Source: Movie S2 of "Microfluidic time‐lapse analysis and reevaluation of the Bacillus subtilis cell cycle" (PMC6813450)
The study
The authors follow single cells of the rod-shaped bacterium Bacillus subtilis over many generations in an agarose-based microfluidic device, measuring cell length and division timing in two growth media.

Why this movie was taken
It is part of the description of the imaging system. Strain sL105 (168CA background) constitutively makes WALP23-mGFP, an artificial transmembrane helix fused to GFP that labels cell membranes, including division septa. Cells grow in fast-growth medium (FM) at 32°C along a straight channel moulded in agarose, 0.8-1.0 µm wide. Three strips show the same field: top, grey transmitted light (probably bright field); middle, membrane fluorescence (green); bottom, apparently the same fluorescence after image processing to outline cell boundaries. One frame per minute; the printed clock runs from 0 to 280 min. Imaging began after 30 min of acclimatization. No scale bar.

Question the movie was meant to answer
How do cells in the channel grow and divide over time in this medium, and how do the membrane label and the transmitted-light view each show division?

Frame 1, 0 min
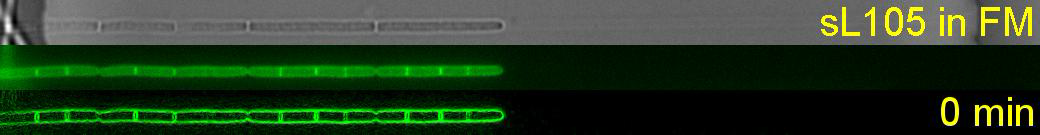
The system is a single file of *Bacillus subtilis* rods confined in an agarose channel about one cell wide. From other work, each rod lengthens by inserting new peptidoglycan along its side wall. FtsZ then assembles at midcell and directs the building of a cross-wall lined on both faces by new membrane. Autolysins later split that wall and the new poles round off, so sister cells can be separate compartments while still joined in a chain. WALP23-mGFP marks membrane passively, so a septum, with two membranes packed together, should look brighter than the side wall. The movie will test how growth and septation repeat in fast medium, and how soon each view reveals a division.

The chain already contains cells at different cycle stages. The membrane label shows about a dozen crossing bands or pinches at uneven spacing, whereas transmitted light shows only about four clear boundaries. Many sisters therefore probably have septa but have not begun to separate; in this species the unsplit cross-wall is known to be hard to see without a membrane label (PMC4805268). Three junctions are visibly pinched, consistent with older divisions whose poles are being remodelled, and each matches a transmitted-light boundary. The leading cell ends in a smooth, rounded pole facing empty channel, leaving room for growth to push the chain forward. Growth rate cannot be judged from one frame.

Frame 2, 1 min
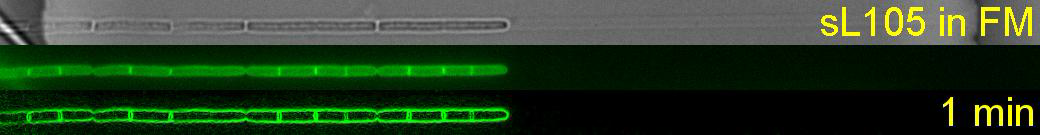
The cells are elongating along the whole chain, and since they cannot widen, their growth pushes the file out in both directions. The leading pole advances slightly into empty channel, while septa nearer the entrance move the opposite way. A septum about a third of the way back from the leading pole stays almost still, and displacement increases with distance from it. The channel edge holds its place, so this is not stage drift. That gradient fits many cells each inserting side-wall material, not growth from the leading tip. The chain between its outermost clear septum and the leading pole lengthened by roughly 3%, which would mean doubling in about 25 min, though one minute gives only a rough estimate.

No new septum is evident; the membrane label shows the same bands. The three pinched junctions still each match a transmitted-light boundary, which supports the idea that this view mainly reveals older, remodelled divisions.

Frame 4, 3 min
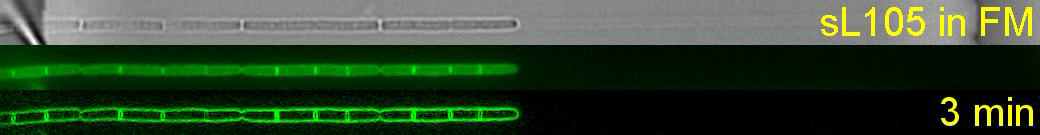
The longest undivided compartment, one junction behind the middle pinched division, has probably begun to septate. At 1 min it had no internal cross-band. From 2 min a faint one lies close to its midpoint, and it is still there at 3 min, much weaker than neighbouring septa; over those two minutes the cell lengthened by about 6%, no more than the rest of the chain. This fits FtsZ-directed ingrowth of two membranes at midcell, though FtsZ itself is not labelled, and a signal this weak could still be an incomplete septum. Transmitted light shows no boundary there, as expected if the cross-wall has not yet started to split.

The rest of the chain keeps elongating at a steady rate. Between the same outer pinched junction and the leading pole it gained about 5% in two minutes, implying doubling in roughly 27 min, close to the earlier estimate. The portions on either side of the stationary septum stretched by similar fractions, which strengthens the case for growth distributed among all cells. No junction has visibly come apart.

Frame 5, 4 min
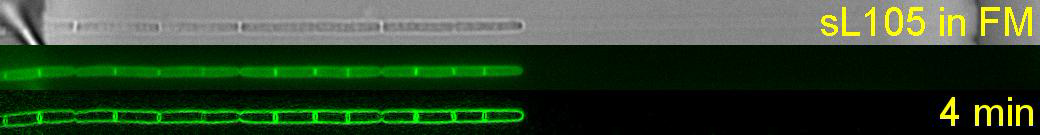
The whole chain is still elongating, and no division step clearly completes in this minute. From the outer pinched junction to the leading pole the file gained about 2%, roughly the same fraction ahead of and behind the pinched junction nearest the leading pole. That keeps the doubling estimate near half an hour and again favours wall insertion by all cells.

Septa in the leading group are at different stages. The one nearest the pinched junction remains the brightest, with straight flanks and no transmitted-light boundary, so it looks like a finished cross-wall that has not begun to split. The next one forward is different: its membrane band has dimmed by about a third since 2 min, and a weak transmitted-light boundary now lies on it. Wall splitting and pole remodelling have probably begun there, separating the two membranes that made the band bright. The new midcell band noted at 3 min is still too faint to call a closed septum.

At the entrance, the rear cells now lie slightly askew, probably because growth pushes them out where the walls no longer keep them straight.

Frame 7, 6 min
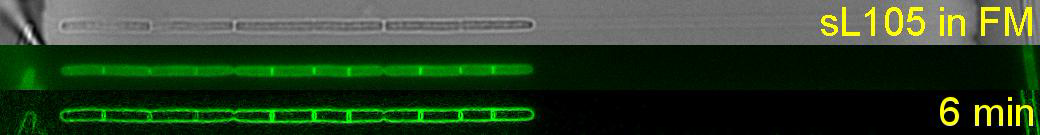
The chain has lost its rear cells at the outer pinched junction, the first complete sister separation in this movie. The junction was still intact at 5 min, but by 6 min the file ends there in a smooth, rounded pole. Both views already showed this division as pinched or bounded, so the poles had probably been shaped by autolysins before the last wall link failed. Medium flow or bending outside the channel may have delivered the final pull; neither force is directly visible. The small fluorescent object left at the entrance may be a detached cell or another passing one.

The cells that remain kept growing: the same stretch to the leading pole gained about 5% in two minutes, again implying doubling in roughly 25-30 min. The recent midcell band persists and moves with its cell, supporting a real septum, but it remains faint and has no transmitted-light boundary. A labelled strand, probably another cell chain, has appeared beyond the channel's far end.

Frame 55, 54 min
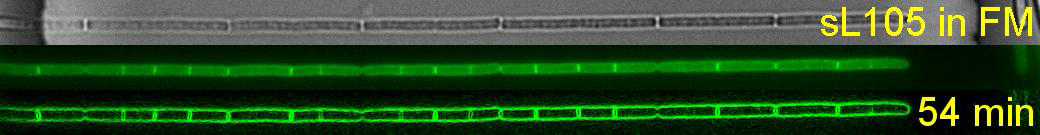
The chain has kept up exponential growth for most of an hour and now overfills the channel: its leading pole is near the far end, and its rear extends past the entrance out of view. It also shed cells again on the way: at the entrance it folded at an old junction at about 37 min, and by 40 min it ended there in a free, rounded pole that growth then pushed out of view. Over the last six minutes the stretch between six transmitted-light boundaries and the leading pole lengthened by about 18%, doubling in roughly 25 min. Every interval grew by nearly the same fraction, strong support for side-wall growth in all cells.

Septation keeps pace. In the group around the stationary part of the chain, two sister compartments flanking an older septum have both gained or strengthened a near-midpoint band, making four compartments from two, probably because sisters share a birth time. Transmitted light still shows that group as one unit, so new septa form before old ones split. The longer leading cells lag, with only a faint possible band in the endmost one. No junction separated during these last minutes.

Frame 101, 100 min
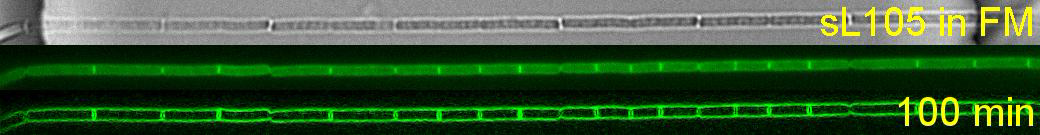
The chain has reached a throughput state: growth continues inside the channel while surplus cells are pushed out of both ends. Its leading pole left the view at about 66 min. At the entrance the chain broke at a pinched junction between 83 and 84 min, leaving two rounded poles facing each other, and the file now bends there at another pinched junction. Over the last six minutes the stretch between the outermost traceable pinched junctions lengthened by about 18%, again doubling in roughly 25 min. Its four segments stretched almost equally, so confinement has not visibly slowed growth. Compartments are on average about a tenth longer than at 54 min, a difference no larger than the swing between successive division waves, so division is roughly balancing elongation.

Just ahead of the nearly stationary junction, two neighbouring pairs have become groups of four. In the more forward pair, one cell showed its new midcell septum about four minutes before its sister, so sisters are only roughly synchronous. Transmitted light now shows a weak boundary at the older, central septum of these groups but not at the newest ones, probably marking early wall splitting or remodelling that lags septation.

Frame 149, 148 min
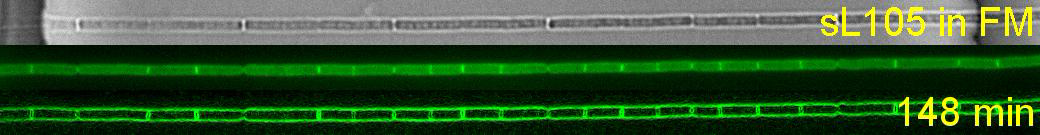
The chain is still doubling in roughly 25 min and keeps shedding cells at both mouths of the channel. It broke at pinched junctions at the far exit between 110 and 111 min and again between 135 and 136 min, and at the entrance between 117 and 118 min and between 136 and 137 min. Each break exposed a smooth, rounded pole that growth carried out of view within a few minutes; the last pair left at about 142-144 min. Over the last six minutes the stretch between the outermost pinched junctions lengthened by about 18%, almost evenly. Average cell length inside the channel is close to that at 100 min, so division still balances elongation.

Division came as a burst among relatives. Just ahead of the nearly stationary pinched junction, all four cells gained faint near-midpoint bands around 144-145 min, making eight compartments. Behind it, three of four followed within a few minutes, while the rearmost lagged. Shared ancestry probably keeps these cycles aligned, with drift between lineages.

Transmitted light shows boundaries at several older septa within these groups but none at the new ones. Septa followed from their first appearance reached a clear transmitted-light boundary only about 40 min later, so wall splitting lags septation by well over one doubling time.

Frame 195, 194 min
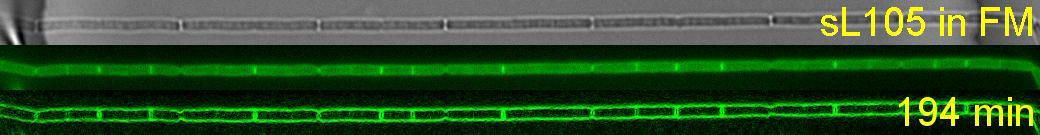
The chain is entering another wave of septation while still doubling in about 24 min. Over the last six minutes the stretch between four pinched or older junctions grew by about 19%, each segment by nearly the same fraction, so confinement still does not visibly slow wall growth. In that stretch, eight compartments became eleven. The foremost pair divided as near-sisters: one gained a midcell band around 190 min, the other a minute or two later. The previous burst peaked near 145 min, so this one probably lies two generations on.

Synchrony is looser here. Just ahead of the stationary junction, an older septum splits its group about 40:60, yet the longer compartment, now the longest in the stretch, has no visible septum. Length alone therefore does not set division timing. New septa still lack clear transmitted-light boundaries.

Old junctions also fail or bend at the channel mouths. At the entrance the chain broke at a pinched junction between 165 and 166 min. At the far exit it folded sharply at a pinched junction that then moved outward with its cells, still attached. Remodelled poles therefore act as flexible hinges before they part, probably bent by flow.

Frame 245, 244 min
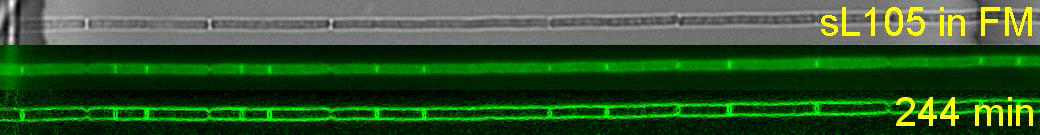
The chain is doubling in about 25 min, but it did not do so throughout. Between about 209 and 222 min every measured part of the chain slowed together, to a doubling time near 33 min, and then recovered. A change this uniform probably came from shared conditions such as medium supply, not from individual cells. Over the last six minutes its pinched or visibly bounded segments lengthened by 17-19% on both sides of a nearly stationary junction, so all cells still elongate alike after four hours. Breaks at pinched junctions continued at the entrance (207-208 and 230-231 min) and at the far exit (208-209 min). Compartments are on average about a quarter longer than at 194 min, which had followed a division wave.

Septation is uneven. Toward the entrance, two adjacent pairs of nearly equal-length sisters each gained one new midcell band around 240-241 min, strengthening by 244. In both pairs only the sister nearer the entrance septated, so equal size and shared birth do not guarantee simultaneous division. Just behind the stationary junction, one compartment is about twice as long as the cells that divided, yet has no visible band. It probably missed or delayed a septation while wall growth continued, though a faint septum could escape detection.

Ahead of that junction, an older, already faintly bounded septum now appears more notched, with a weaker membrane band, as expected if its wall is splitting and new poles are rounding. The new septa remain without clear transmitted-light boundaries.

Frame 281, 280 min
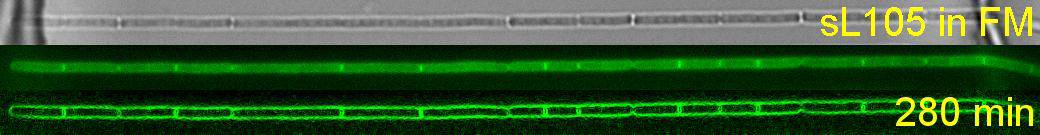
The chain shed its entrance-side cells between 274 and 275 min by breaking at an old, pinched junction, exposing a smooth, rounded pole. That pole kept moving outward and almost reached the view's edge by 280 min, driven by wall growth throughout the file. Similar breaks came at the entrance at 245-246 and about 261 min, and at the far exit at 253-254 min. Growth dipped in the meantime: doubling took about 35 min at 244-254 min and 30 min at 254-264 min, then recovered to about 26 min, and segments lengthened by about 13-19% over the last six minutes, doubling in roughly 27-28 min. The chain therefore slowed for a while but was not steadily running down.

The overlong compartment behind the nearly stationary junction resumed dividing. It gained a first septum at about 248-250 min, placed well off centre, about a third of the way from its forward end, and a second in the longer part at about 270 min. It now spans three unequal compartments, so septation was delayed, not abolished. Three septa that were membrane bands without transmitted-light boundaries at 244 min are now pinched and bounded, their bands weaker. Traced back to their first appearance, they took roughly 35-50 min to show that boundary, more than one generation.

Ahead of the stationary junction, two more cells gained near-midpoint bands around 276 min. In one sister pair only the longer has septated; in the other, its sister had divided before 274 min.

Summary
*B. subtilis* grows here as a chain of rods that lengthen along their side walls, divide by midcell septa lined with WALP23-mGFP-labelled membrane, and only later split the shared wall. Matched segments stretched by similar fractions from the first minutes onward, so growth is spread among all cells, not confined to the leading pole. The chain doubled in about 24-26 min for most of the movie. It slowed as a whole twice, to about 33 min at 209-222 min and about 35 min at 244-254 min, and had recovered to about 26 min by 264-274 min.

The leading pole neared the far end by 54 min and left the view at about 66 min; from then on surplus cells left both ends. Mean compartment length rose and fell with waves of septation roughly one doubling time apart, notably around 144-145 and 190-192 min, though synchrony was loose. Complete separation was frequent but confined to the channel mouths. The chain broke at pinched junctions at least eleven times at the entrance (first at 5-6 min, last at 274-275 min) and four times at the far exit (110-111, 135-136, 208-209 and 253-254 min).

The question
The movie answers this largely but not completely. Growth and repeated midcell septation are clear (0-6, 54, 144-148, 190-194 and 240-244 min). The membrane label shows a new septum first, as a faint crossing band that strengthens for about 10-15 min and then slowly dims. Transmitted light shows mainly older junctions, where the wall is probably splitting and poles are rounding. At 0 min it shows about four boundaries, against about a dozen labelled crossings. Septa followed individually gain a clear transmitted-light boundary, as the outline notches and the band fades, only about 35-50 min after they first appear, or one and a half to two doublings. Cells counted in transmitted light alone would therefore be groups of several compartments. The movie cannot show FtsZ assembly, the moment a septum closes or autolysin activity, and lineages that leave the channel are lost.

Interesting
First, compartments drifted longer without faster growth. Mean length was unusually short at 0 min, just after many cells had septated, then swung with each wave around about 41 pixels at 20-80 min, 45 at 100-180 min and 48 at 200-260 min. Cell size may still have been adjusting to fast medium or to the channel. Confidence is moderate, because faint septa can be missed. Longer acclimatization, or a controlled medium shift with labelled FtsZ, would test it.

Second, one compartment reached about twice the length of cells already septating at 244 min. It then gained an off-centre septum at about 248-250 min and another at about 270 min, giving three unequal compartments. Septation may have been delayed by chromosome problems or failed FtsZ ring assembly while wall growth continued. Its birth and division fell near the two slow spells, though many neighbours divided normally. Imaging FtsZ and nucleoids together, with varied illumination to check phototoxicity, would help.

Third, every visible break came at a pinched junction at or just inside a channel mouth, where the chain can bend. Some pinched junctions inside the channel stayed together for an hour or more. Autolysis may need mechanical help to finish separation, or the walls may simply hold already severed poles end to end. Varying flow, releasing chains from the channel and comparing autolysin mutants would distinguish these.

